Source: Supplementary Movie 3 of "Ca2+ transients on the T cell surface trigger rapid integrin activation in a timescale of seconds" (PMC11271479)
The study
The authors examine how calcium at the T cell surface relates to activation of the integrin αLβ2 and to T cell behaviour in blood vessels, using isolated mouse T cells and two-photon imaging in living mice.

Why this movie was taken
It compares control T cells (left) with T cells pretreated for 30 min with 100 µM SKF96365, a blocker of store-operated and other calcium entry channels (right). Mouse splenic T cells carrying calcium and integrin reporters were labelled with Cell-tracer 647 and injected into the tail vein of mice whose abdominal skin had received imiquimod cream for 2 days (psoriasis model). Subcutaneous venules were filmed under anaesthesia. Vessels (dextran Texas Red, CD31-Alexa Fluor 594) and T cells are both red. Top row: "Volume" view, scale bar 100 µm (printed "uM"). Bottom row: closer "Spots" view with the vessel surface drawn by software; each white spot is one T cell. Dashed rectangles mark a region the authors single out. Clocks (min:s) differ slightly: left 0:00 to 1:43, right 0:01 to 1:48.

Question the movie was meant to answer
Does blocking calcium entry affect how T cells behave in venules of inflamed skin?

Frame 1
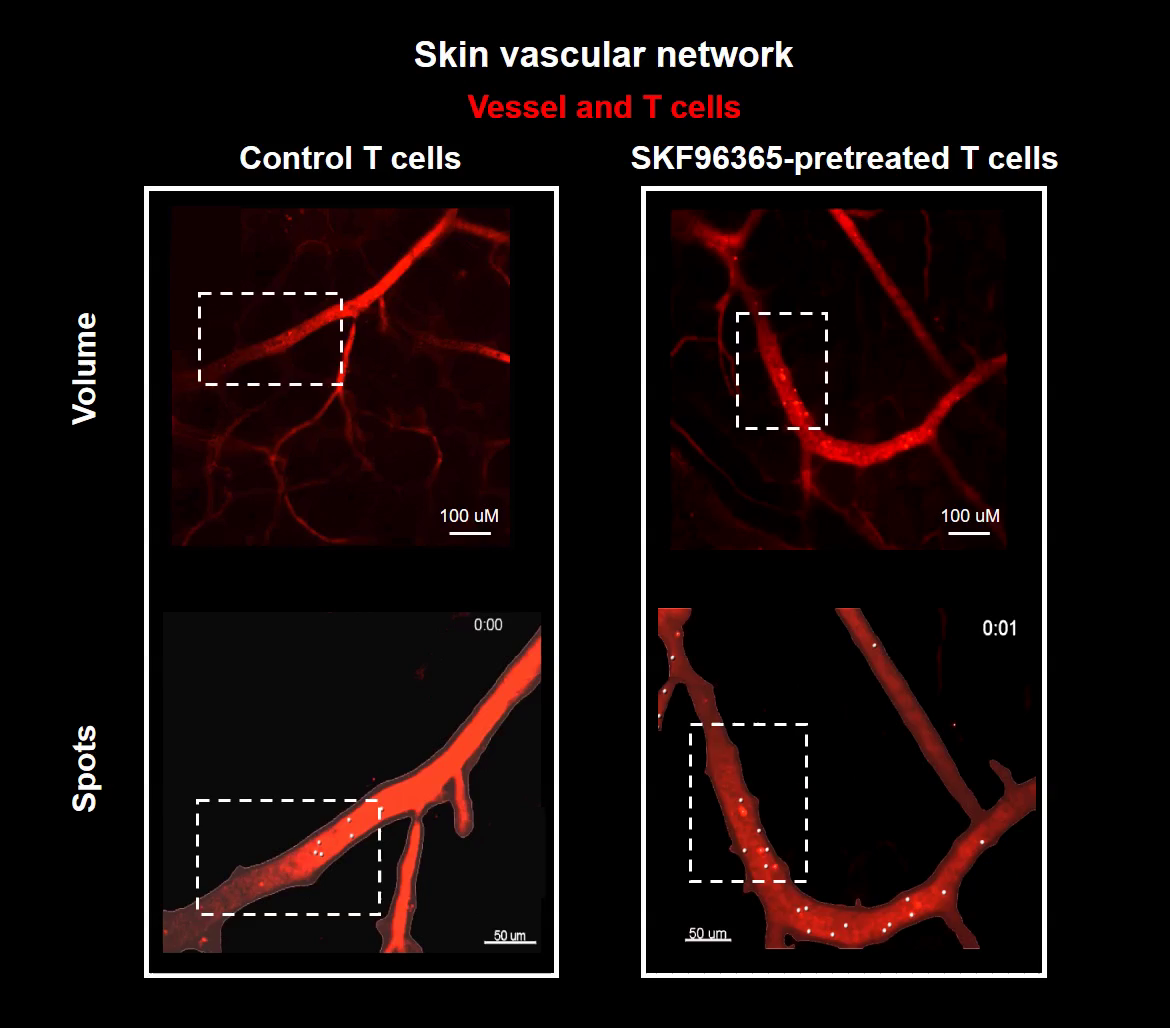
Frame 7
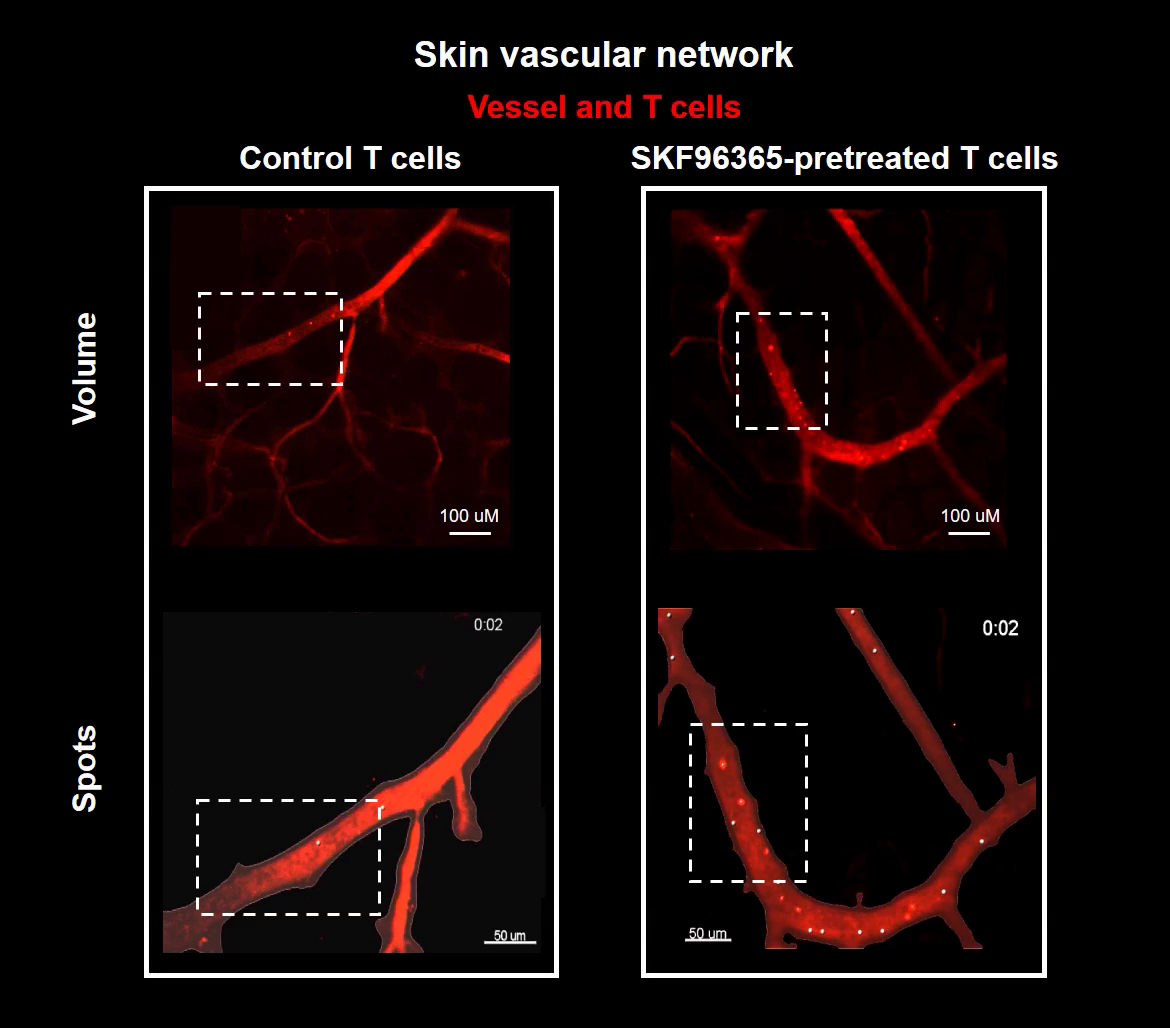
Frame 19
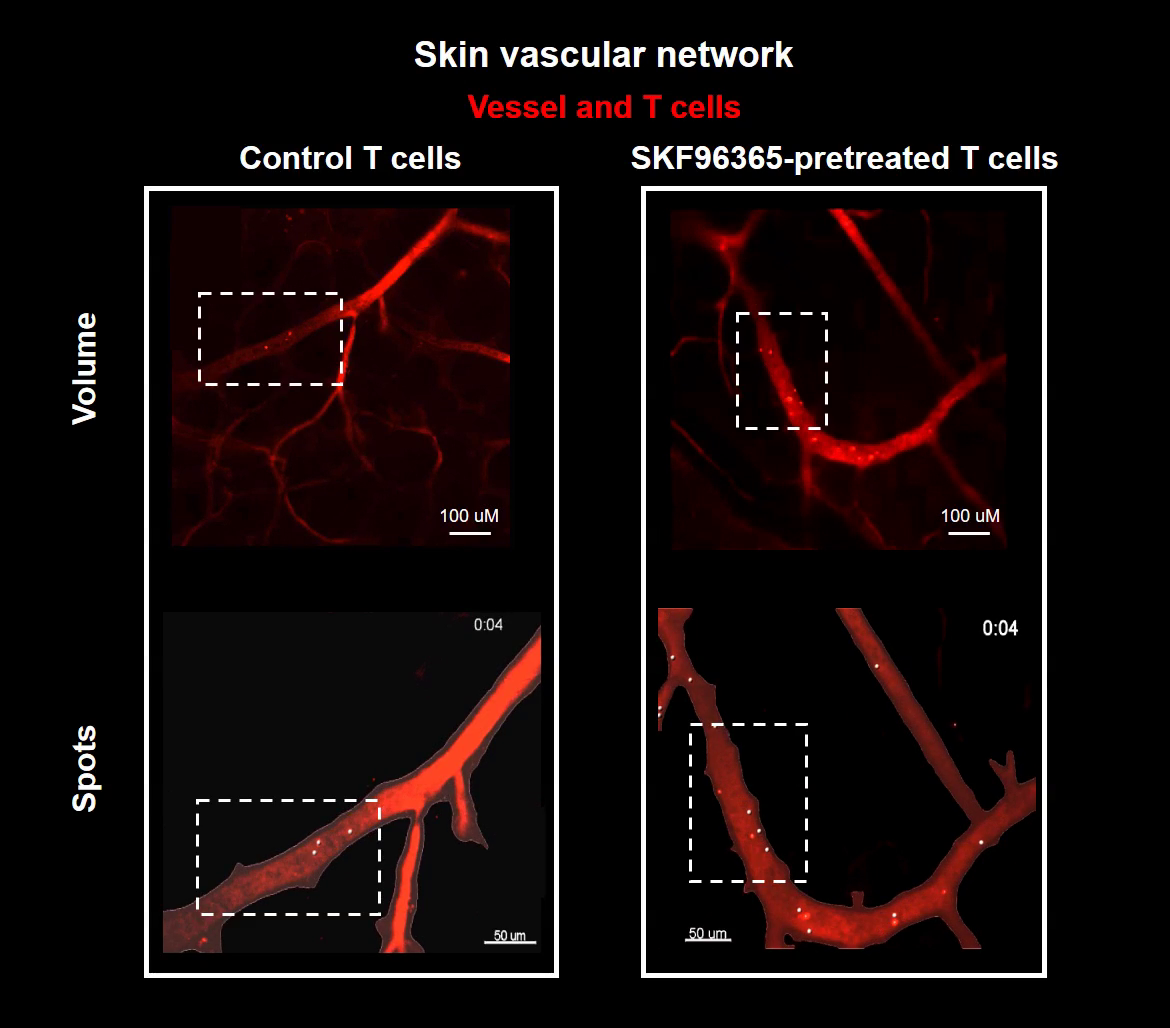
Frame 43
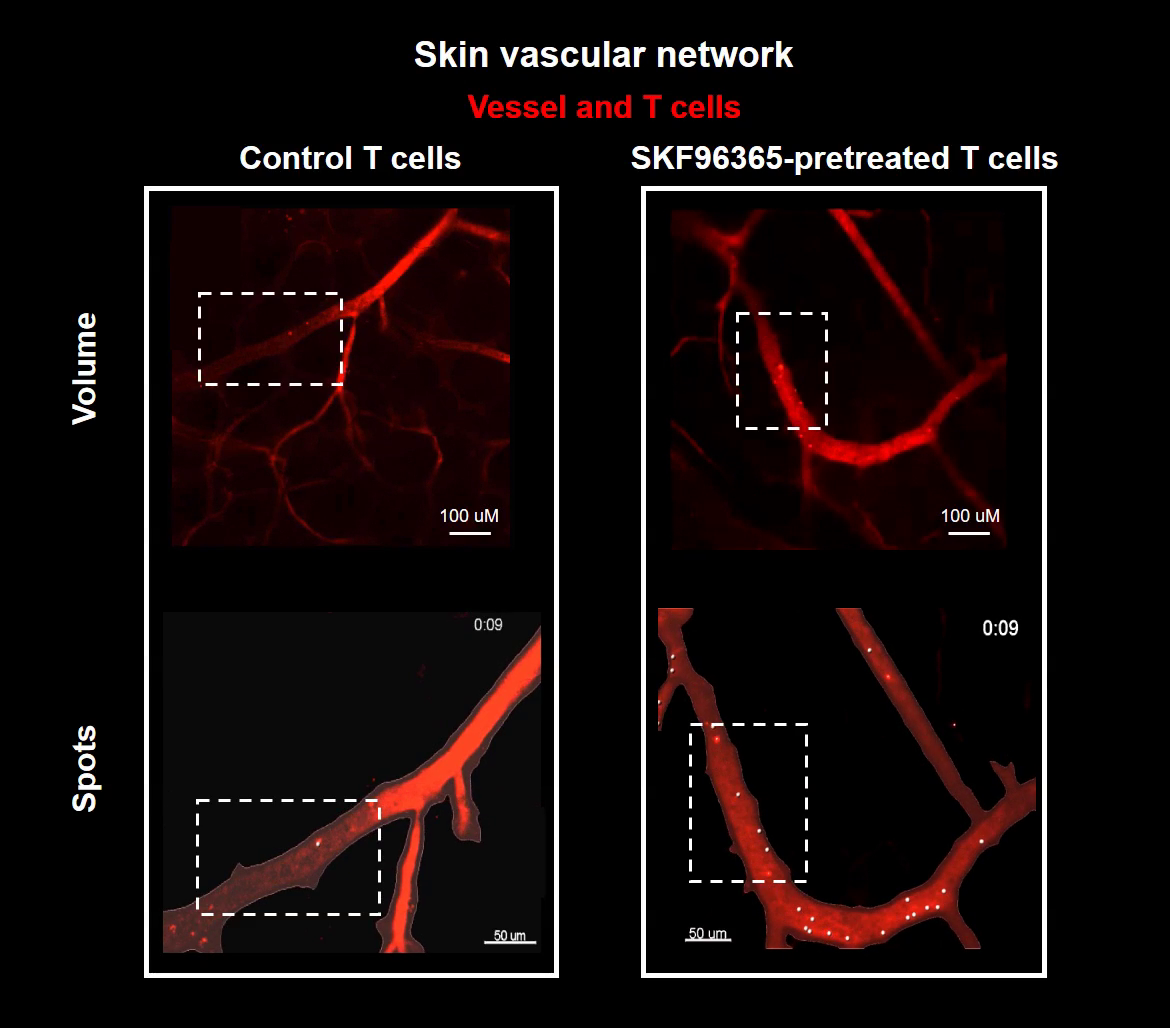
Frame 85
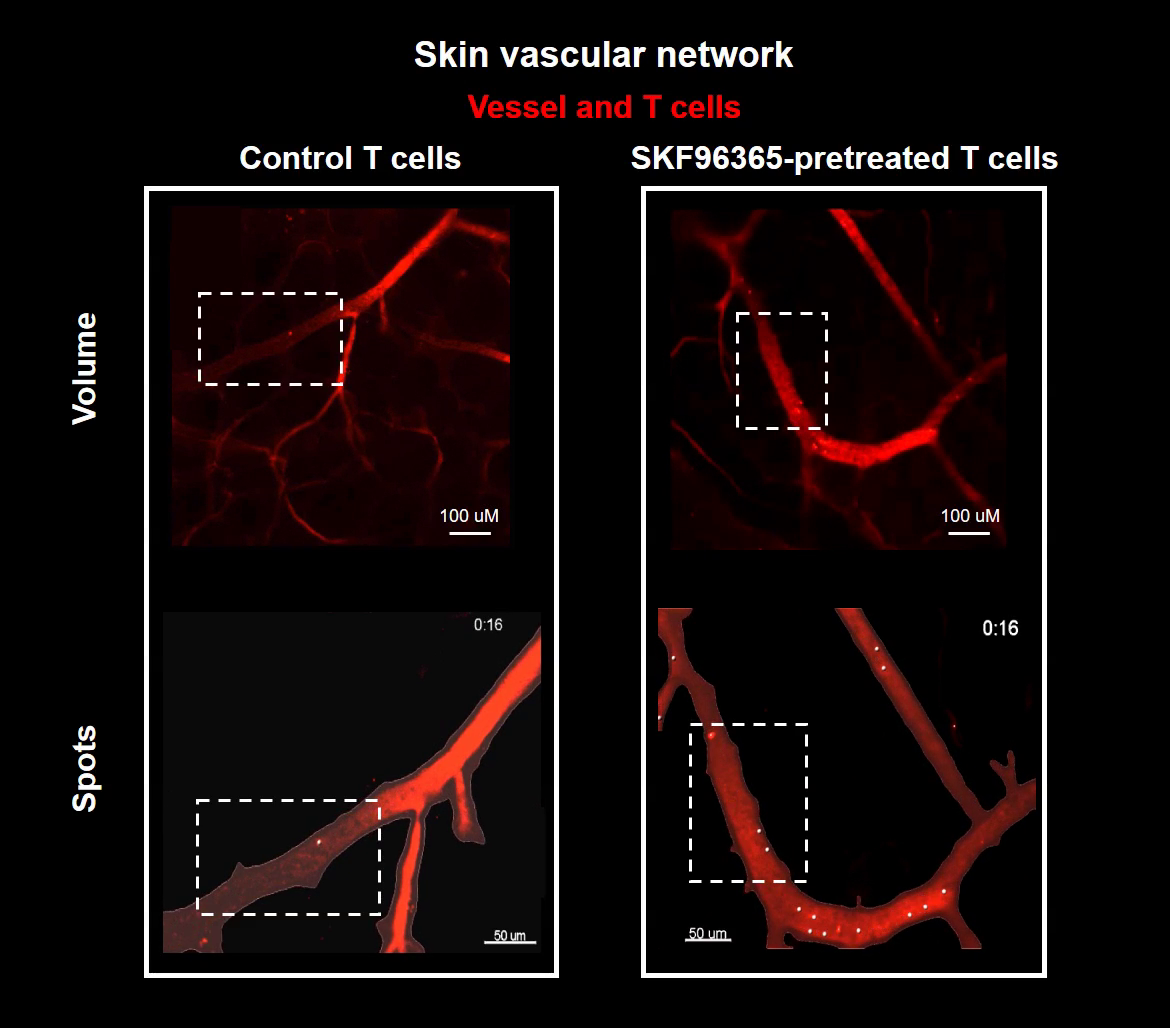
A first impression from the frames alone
The boxed control segment dims within seconds and stays dim, although cells enter it from a junction that stays bright. Seen: the boxed segment starts fairly dextran-bright next to the junction, dims over about the first 5 s and stays much dimmer than the trunk and side branches to the end. Rolling cells enter from the junction end, so blood from a bright source should keep the segment bright. Inference: the segment may have moved off its lumen mid-plane, become packed with red cells as flow slowed, or receive blood from an unseen source. A red-cell-packed, slow segment would itself retain T cells and would confound the drug comparison. The direction of travel also leaves open whether the trunk is a feeding vessel or one of several tributaries draining into the box.

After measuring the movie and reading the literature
Dye fades in one vessel, probably by bleaching
In the one control vessel shown, the dye in a boxed segment fades within about five seconds while the vessel feeding it stays bright; the fading is real in the pixels, but its cause is untested, and bleaching of slowly passing plasma by the scanning laser is only somewhat more likely than a change in the blood itself.

Tests that would settle the cause come first, because none could be run: blood velocity in each vessel, a low-power or paused-scan comparison, and the bleaching rate of still dextran. The cause therefore stays inferred.

What is seen is clear. In one control movie the boxed venule loses its dye signal in about five seconds (middle 140 to 80 display units) and then sinks slowly, while the trunk stays near 270 and tissue background at 21-23. Of seven vessels measured in that field, two faded this way: the box and the right-hand branch. Edges and background did not move in those seconds, so loss of focus alone is unlikely for the fast phase; drift and focus changes come later. At least one rolling cell travels from the junction into the box.

Within the box, points further downstream fade later (rho 0.94), but the ordering disappears when the section beside the junction is included (rho 0.30), and the fitted front speed is unstable. Such ordering suits both bleaching and wash-out.

Bleaching of lingering plasma, refreshed from outside the scanned field, is the leading reading at about 45%. The right branch is brightest at the field edge. In Movie 1 brightness retreats toward the field edges and bright plasma later returns, and still tissue loses half its green signal. The principle is established in microfluidics.

Several measurements oppose it. Five of seven vessels, thin ones included, do not fade. Static background falls only from 22 to 18 in 100 s, far more slowly than the box. Movie 1 does not repeat the five-second fade: its box dims mostly after about 30 s, two of its three measured edge points also dim, and one capillary never recovers. That requires a change of flow. A haemodynamic change, alone or with bleaching, is thus a close rival at about 35%. Red-cell packing as sole cause is not shown.

The timing argues against adherent cells as the cause of the lumen fade: it is over by image 6-8, whereas stationary spots in the box stay at one or two until about image 48 and reach eight by about image 72. Fig. 9b shows the bright and dim states without comment; the caption phrase on quenching concerns Movie 1.

The first reader's observation stands with corrections. The worry that slow flow confounds the displayed drug comparison remains possible but untested, for one pair of movies only. The drug vessel shows no lasting early fade, yet its flow was not measured, and Fig. 9c is not challenged.

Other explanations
Haemodynamic change, such as a plasma-rich slug replaced by darker, red-cell-rich blood or by another tributary: about 35%. For: downstream order; speckle in the dim lumen (variation 7.5-10.5%); Movie 1's late onset and later refill need a flow change in any case. Against: two separate vessels fade together; the persistent dimming inward from the field edge. Bleaching and slowing may act together.
Focus or depth: about 12% for the fast phase, more after 10 s. For: later drift and newly focused vessels; tilt could make the standing gradient. Against: no edge shift and steady background during the first 5 s.
Red-cell packing with stasis as sole cause: about 5%. A cell still rolls through; haematocrit not measurable here.
Dye clearance or leakage: under 3%. Background does not rise and trunk stays bright.
Quenching by adherent T cells (caption of Movie 1): under 2% for the lumen. The fast fade ends by image 6-8, while stationary spots number 1-2 until about image 48 and reach 8 by about image 72.
Whole-panel display rescaling: excluded as sole cause, since other vessels and background in the same frames hold.

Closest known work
Nearest: PMC8708141 (opened): dye passing a laser focus is dimmer the longer it dwells, and intensity reports flow speed. Same principle; a microfluidic spot study, not a venule movie.
PMC10362154 (opened): multiphoton bleaching and recovery in laminar and shear flow. Same physics; deliberate point bleaching, aimed at diffusion.
PMC6048163 (opened): mouse ear skin vessels sorted by dextran arrival and red-cell speed; venules below 100 µm/s. Offers the missing measurement; no such fading in the passages read.
PMC3415426 (abstract only): bleaching during capture in FRAP.
What is left as new: no principle; only an unremarked example in this movie, with cause unproved. Six searches found no report of this fading in an adhesion movie, which is a limited search.

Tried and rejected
Speckle correlation for blood velocity: ambiguous peaks (-37 and -2 px per image), unused. Cell bleaching as a positive control in Movie 3: detector mostly caught the dashed box, unused. Stationary-spot count in the drug panel: contaminated by the dashed box, so no arrest comparison with the drug is made. First drug-panel regions misplaced, replaced. Trunk texture: display near ceiling. Bleach-plus-transport fit: underdetermined, not run; the moving-front fit cannot separate bleaching from wash-out.

